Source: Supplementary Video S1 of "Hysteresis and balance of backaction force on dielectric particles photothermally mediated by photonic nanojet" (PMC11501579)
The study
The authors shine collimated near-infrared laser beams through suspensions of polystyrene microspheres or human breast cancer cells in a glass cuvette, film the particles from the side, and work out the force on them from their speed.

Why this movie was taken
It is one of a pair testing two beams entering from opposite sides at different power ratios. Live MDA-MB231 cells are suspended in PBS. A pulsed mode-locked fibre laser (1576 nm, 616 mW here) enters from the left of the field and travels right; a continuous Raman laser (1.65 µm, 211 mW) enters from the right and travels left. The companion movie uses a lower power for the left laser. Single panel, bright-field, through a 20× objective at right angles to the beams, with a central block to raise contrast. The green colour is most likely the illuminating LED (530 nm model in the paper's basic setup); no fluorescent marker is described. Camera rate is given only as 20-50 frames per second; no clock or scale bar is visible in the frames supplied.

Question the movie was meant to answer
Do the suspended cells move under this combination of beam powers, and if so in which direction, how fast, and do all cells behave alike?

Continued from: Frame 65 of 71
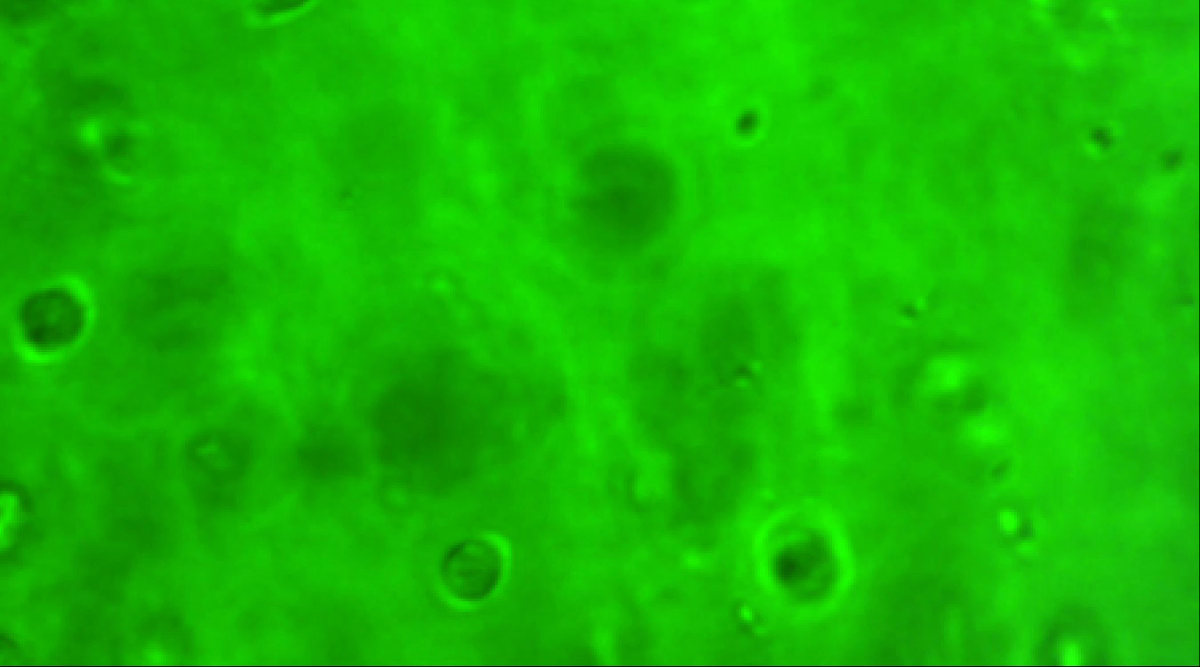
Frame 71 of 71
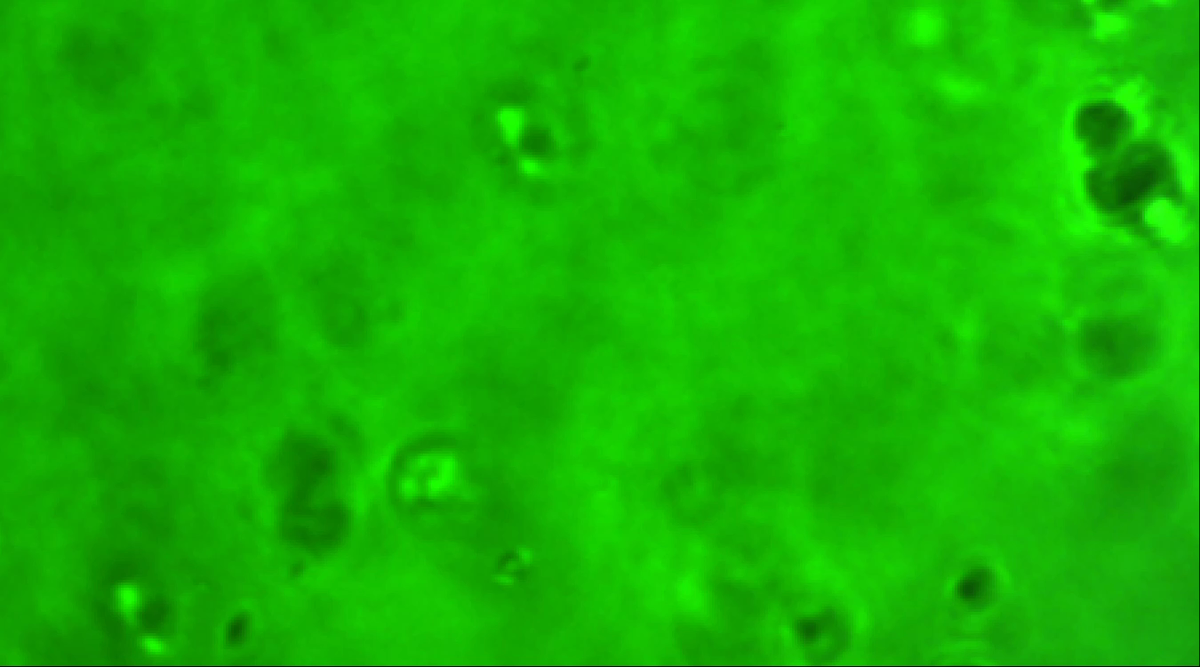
The buffer carries the suspension to the end in the Raman beam's direction, by about seven and a half more cell diameters. Two shared long steps, roughly twice and three times the usual, lengthen vertical movement too, so skipped frames are likelier than optical surges. Specks far smaller than a cell keep pace with their surroundings to within a few percent.

The depth gradient also persists. An unresolved bright body sinks about one diameter and takes on a round outline with coarse bright patches inside, probably a cell still short of focus. The dark granular cell ahead rises about half a diameter, blurs and overlaps another dark disc. The focused cell nearby stays level while darkening.

A new upstream cluster contains a dark round body and a larger, elongated dark one below it, with a bright-centred third body at its far edge. The two dark ones share sharp edges and contrast, which suggests similar depth, so adhesion is plausible; the larger may itself be two cells. The cluster is seen too briefly to decide.

Overall, all trackable cells travel against the stronger beam with largely shared speed. That favours flow, possibly convection, but without a beam-off comparison neither heating nor optical force can be isolated.

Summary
Suspended MDA-MB231 cells cannot swim over such short times, so drag from the buffer and any optical push set their motion. From frame 1 to frame 71, the whole suspension travels with the Raman beam, roughly 65-70 cell diameters in total as successive cells cross the field. The pace is steady apart from long steps shared by all cells (after frames 13, 36, 40, 43, 58, 65 and 69), probably skipped frames, and one repeated frame (60 repeats 59). Real times cannot be given.

Specks far smaller than cells keep nearly the same pace, which favours moving buffer. Speed is graded in space: it is some 10-15% higher on the downstream side and also about 10% higher toward the top of the field. Vertical motion is graded with focal depth: bright-centred cells sink, focused cells stay nearly level and blurred dark discs rise. Individual cells pass through these states in order. This fits a convective roll, probably heat-driven, though heating was not shown. In other work, a 1.48 µm laser absorbed by water drove convection that carried microparticles well beyond the reach of radiation pressure (PMC5662569). Cells that come into focus usually show granules inside complete rims, without clear lysis. Several apparent blebs and pairs prove to be overlaps at different depths.

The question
Partly answered. The cells clearly move, with the 211 mW Raman beam and against the 616 mW pulsed beam (frames 3-71). I saw no reversal. Pace is about 0.9 cell diameter per frame between long steps; if every camera frame were kept at 20-50 per second this would be roughly 18-44 diameters per second, but without a clock or scale absolute speed is uncertain. Cells behave nearly alike along the beams, but differ vertically with depth (clearest in frames 13-25, 38 and 56-65). Matching speck speeds (frames 20, 33, 56 and 71) suggest flow dominates.

In the companion movie, with less power from the left, cells move the other way, with the pulsed beam, and about seven times less per frame. A simple balance of photon push predicts the opposite: more power from the left should drive cells rightward, not reverse them to leftward. Flow whose pattern changes with heating could do this, but so could a different residual flow or position in the cuvette. Without beam-off or single-beam controls, the pair cannot isolate optical force or show that the power ratio alone sets direction.

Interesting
1. Persistent doublets. The frame 1 central pair and the upper pair of frames 43-51 turn while staying in contact, suggesting cell-cell adhesion or incomplete dissociation; the upper pair keeps its spacing to within a few percent. Confidence is moderate, because other close pairs separated. Membrane dyes and confocal imaging, with and without calcium chelation, would test this; doublets should be analysed separately for force.

2. A tadpole-shaped cell (frames 39-54). Its knob keeps its spacing while knob and body cross focus almost together. It could be a stable bleb, or an attached small cell or fragment. I am fairly sure they are joined, but unsure what the knob is. Membrane, actin and DNA labels would distinguish these; blebbistatin would test whether forming such knobs needs myosin.

3. Small, flattened or lobed bodies (frames 22-25 and 65). They may be damaged cells, apoptotic fragments or preparation debris. Confidence is low, and nothing shows that the lasers caused them. Annexin V and propidium iodide before and after exposure, with heated and unexposed controls, would test this.

